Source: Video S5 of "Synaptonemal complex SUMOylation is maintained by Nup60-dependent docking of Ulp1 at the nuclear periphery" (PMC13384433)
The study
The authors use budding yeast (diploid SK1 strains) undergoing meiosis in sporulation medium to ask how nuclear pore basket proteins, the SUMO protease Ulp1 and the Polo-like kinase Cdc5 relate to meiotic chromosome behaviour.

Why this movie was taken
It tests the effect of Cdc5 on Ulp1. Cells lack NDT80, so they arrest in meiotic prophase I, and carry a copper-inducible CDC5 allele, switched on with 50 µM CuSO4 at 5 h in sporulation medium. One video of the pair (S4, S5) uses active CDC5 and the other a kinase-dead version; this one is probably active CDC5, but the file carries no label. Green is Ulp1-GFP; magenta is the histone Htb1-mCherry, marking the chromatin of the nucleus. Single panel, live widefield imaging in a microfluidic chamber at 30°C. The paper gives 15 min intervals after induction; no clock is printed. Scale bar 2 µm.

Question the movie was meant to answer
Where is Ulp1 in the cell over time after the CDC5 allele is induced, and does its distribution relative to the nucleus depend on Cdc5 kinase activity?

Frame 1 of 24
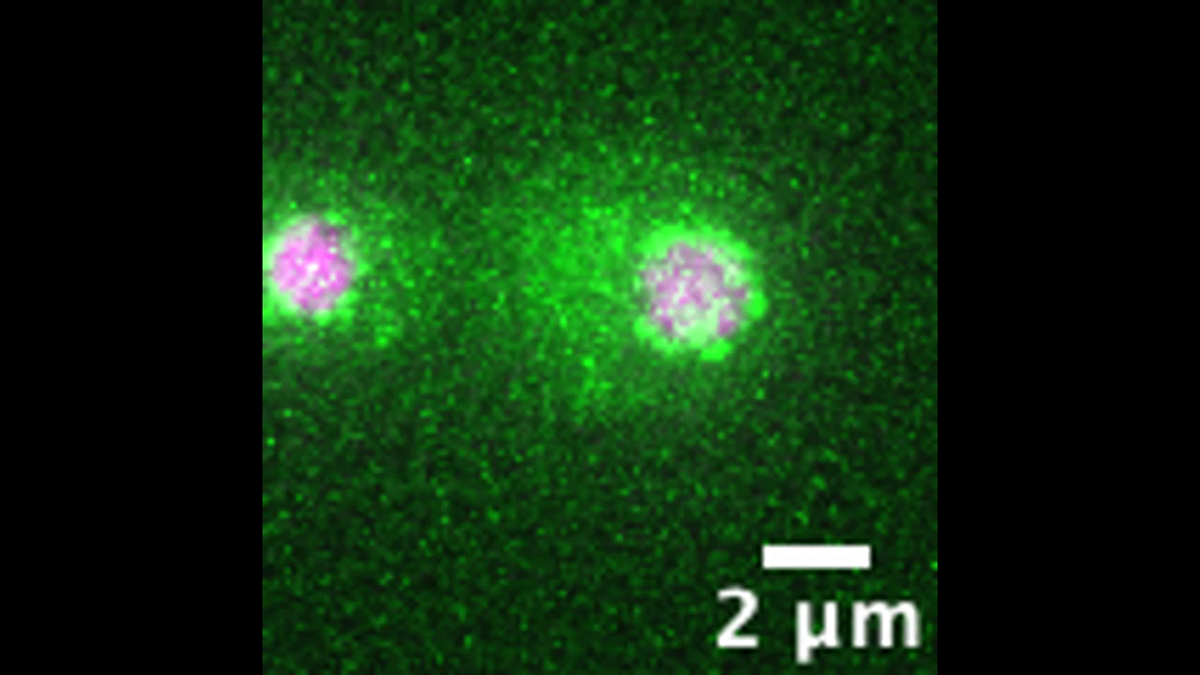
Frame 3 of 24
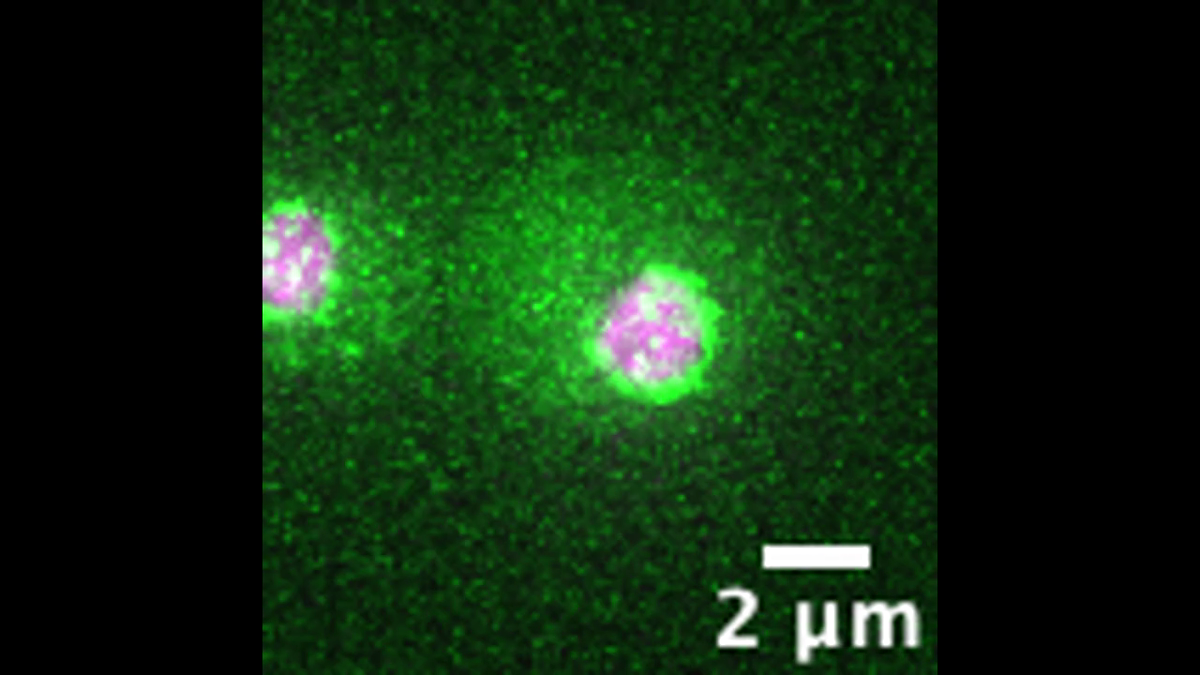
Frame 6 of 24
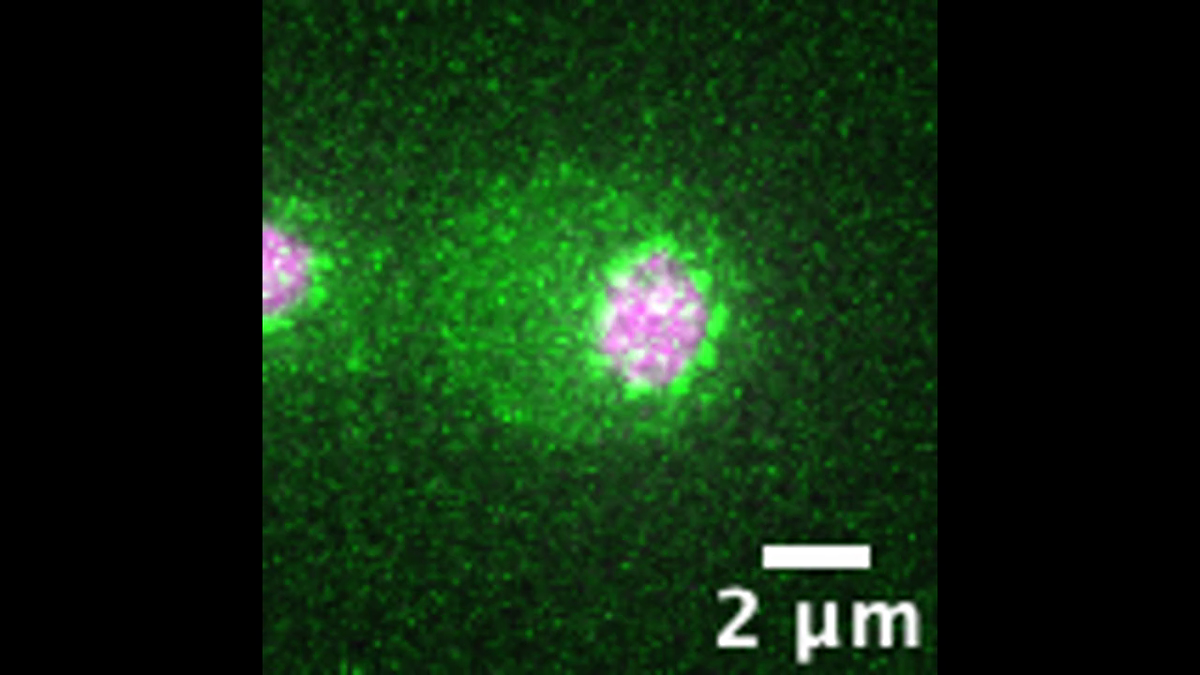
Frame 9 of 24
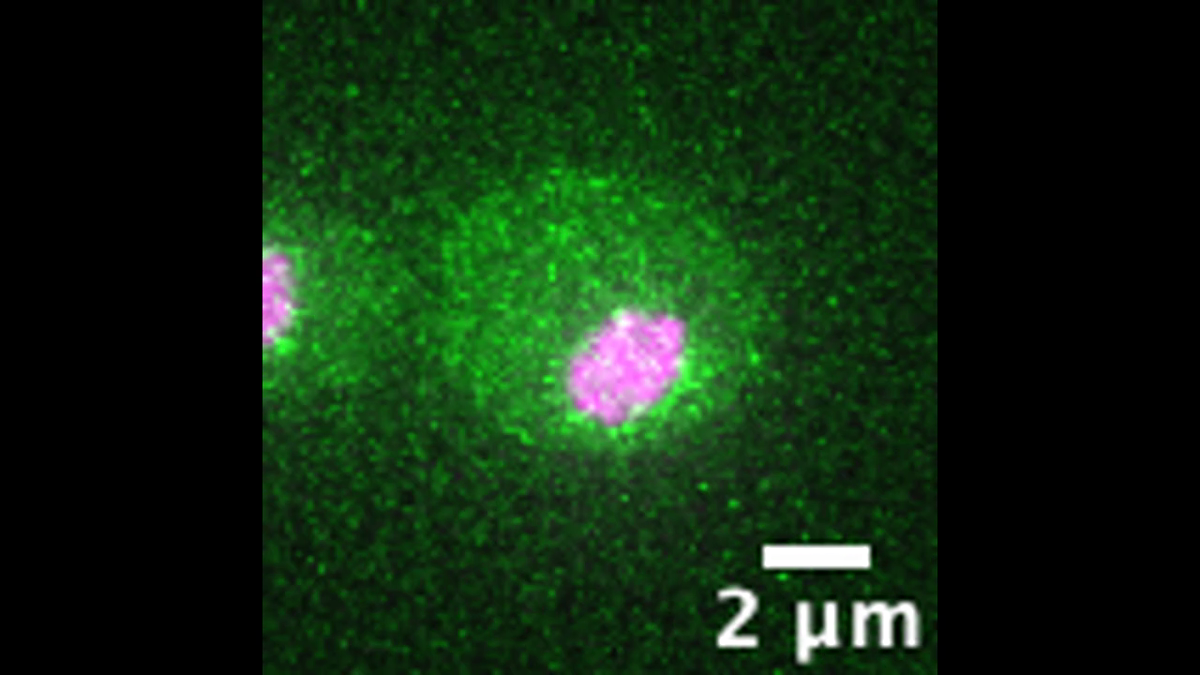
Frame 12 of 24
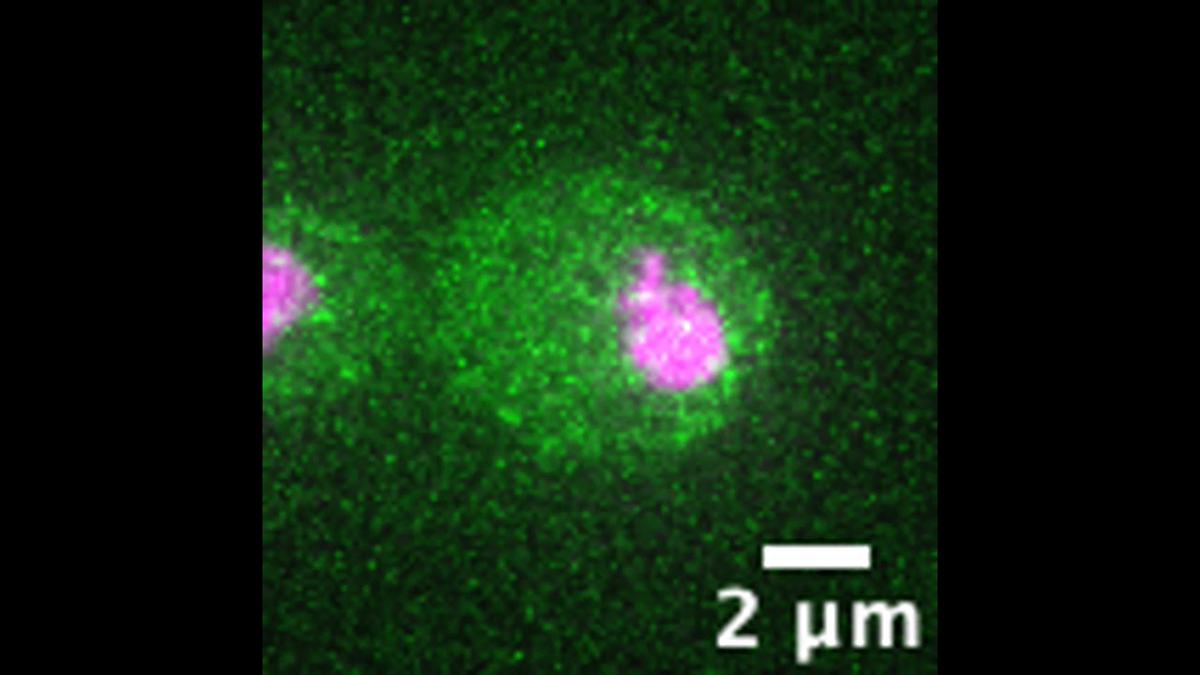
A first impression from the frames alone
Ulp1 leaves the envelope in a switch-like step after a long lag. Frames: the Ulp1 rim is complete through frames 6-7, clearly broken in frame 8, reduced to one arc in frame 9 and nearly gone by frame 10. At the assumed 15 min interval, this is about 90 min of little change followed by most of the loss in 30-45 min, while cytoplasmic signal stays nearly level. Known: in the same ndt80 arrest, induced active Cdc5 detaches Nup60 within about an hour (PMC9754704). Inference: a steadily rising kinase acting on independent anchors might give a gradual fade, so the abruptness suggests a threshold, such as multisite phosphorylation, redundant basket and karyopherin anchors that must all fail, or cooperative basket disassembly. A late, steep rise in Cdc5 in this cell would look the same.

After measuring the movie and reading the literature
Ulp1 fades after short lag; switch unproven
In the one cell shown, the enzyme Ulp1 does leave the edge of the nucleus between frames 6 and 10, but the apparent 90-minute wait includes about 45 minutes before the kinase was switched on, and the data are too coarse to say whether the loss is a switch or a fade.

Two tests the switch claim needs could not be run: Cdc5 level in the same cell, and sampling faster than 15 min. There is one whole active-Cdc5 cell (n = 1).

Ulp1 is a SUMO protease docked at nuclear pores. In this cell, arrested in meiotic prophase, induced Polo kinase Cdc5 makes it leave. The first reader saw a complete rim to frames 6-7, then rapid loss by frame 10, and read it as a switch after a long lag.

The loss is real. Rim signal above cytoplasm averages 69 units in frames 1-6 and 31 in frames 10-13, while cytoplasmic signal is nearly level. Two of two control movies, kinase-dead and probable tether, show no such fall in that window. The neighbouring cell loses its rim at about the same time, though it is cut by the frame edge.

The long lag is half a clock error. Figure 4A shows this very cell: its 0, 30, 60 and 90 min panels match frames 4, 6, 8 and 10 (by eye). Copper time zero is therefore frame 4, and frames 1-3 precede induction. The rim holds for about 45 min after copper, not 90, then fades by about 90 min. Time to make the kinase plausibly explains this delay (inference).

The switch is undecided, and nothing requires it. The authors' single-slice readings for this cell fall steadily, 1.00, 0.87, 0.69, 0.52. My pixels show a hold instead (1.00, 1.08, 0.73, 0.51). The movie is a contrast-adjusted projection with 8-12% of rim pixels saturated early, but saturation is equal in frames 4 and 6, so it does not settle the difference. The transition spans 3-5 frames. A kinase rising linearly from copper addition with simple first-order release makes a shoulder and then a fall; it does better than a sigmoid on three of four measures over frames 1-13 and on two of four over frames 1-20. Peak intensity per angle prefers the sigmoid in both.

Of three active-Cdc5 cells with a printed 30 min value, two hold near 1 at that time, one carrying phosphorylation-resistant Nup60. This supports a short lag. It cannot separate a threshold from delayed expression.

Ulp1 release is the paper's stated result, with this cell's 30 min time course printed. The nearest outside paper, PMC9754704, showed the same induction detaching Nup60. What is new is only finer timing in one cell, so I score it low: a true event, already reported, whose timing was misread and whose mechanism is untested.

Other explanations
1. Threshold or cooperative release (multisite phosphorylation, redundant anchors), about 12%. For: the 30 min hold in 2 of 3 printed cells; peak-per-angle AICc. Against: three of four measures do not need it over frames 1-13; width 3-5 frames. nup60-9A still releases Ulp1, so Nup60 phosphosites alone are not the switch. The decisive test, Cdc5 level against rim in the same cell at 2-3 min, cannot be run here.
2. Late, steep Cdc5 rise in this cell, then prompt release, about 10%. For: the neighbour loses its rim in the same window, as a shared inducer clock would give, though shared induction fits every account. Against: no direct evidence. Not separable from the main account without a Cdc5 reporter.
3. Clipping plus maximum projection as the sole cause of the apparent step, under 3%; as a contributor, likely (8-12% clipped early, 1% late). Against: loss survives in every measure and clipping is equal in frames 4 and 6.
4. Bleaching or defocus as the cause, under 3%: cytoplasm and histone signals hold up; no step in controls.

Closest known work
PMC13384433 (source; opened): same cell, same loss, measured every 30 min; kinetics not analysed. Nearest outside paper: PMC9754704 (opened, passages): same ndt80 arrest, same copper-induced CDC5 and kinase-dead alleles, Nup60-GFP detaches and this needs several N-terminal phosphosites; it follows Nup60, not Ulp1. PMC10355831 (opened, passages): PLK-1 drives stepwise pore disassembly in C. elegans mitosis; different organism and process. PMC4918325, PMC3001445 (search abstracts only): multisite phosphorylation precedents. Left as new: only the frame-level timing in one cell (hold to about 45 min after copper, half lost by about 90 min), which adds little to the printed 30 min values.

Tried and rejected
Rejected: bleaching, defocus; frame 1 as copper time zero. Rim recovery after frame 13 is not supported beyond noise.
Against my own reading: over frames 1-13 straight-line and plain exponential decay fit worse than a sigmoid for rim-cytoplasm (54.2, 58.5 v 50.1) and peak-per-angle (65.8, 70.2 v 50.6). A hold to frame 6.5 followed by exponential loss (half-time 1.6-1.7 frames) fits about as well as the sigmoid (50.2; 51.5), so a lag of about 40 min after copper is real in these pixels. For peak-per-angle the sigmoid beats the rising-kinase model by 4.4 (frames 1-13) and 6.6 (frames 1-20). For it: on the ratio, linear is as good as the sigmoid (-59.4 v -58.1), and over frames 4-13 linear beats sigmoid on rim-cytoplasm (43.7 v 48.2). All fits use 10-20 noisy points from one clipped, projected cell. Figure matching was by eye.

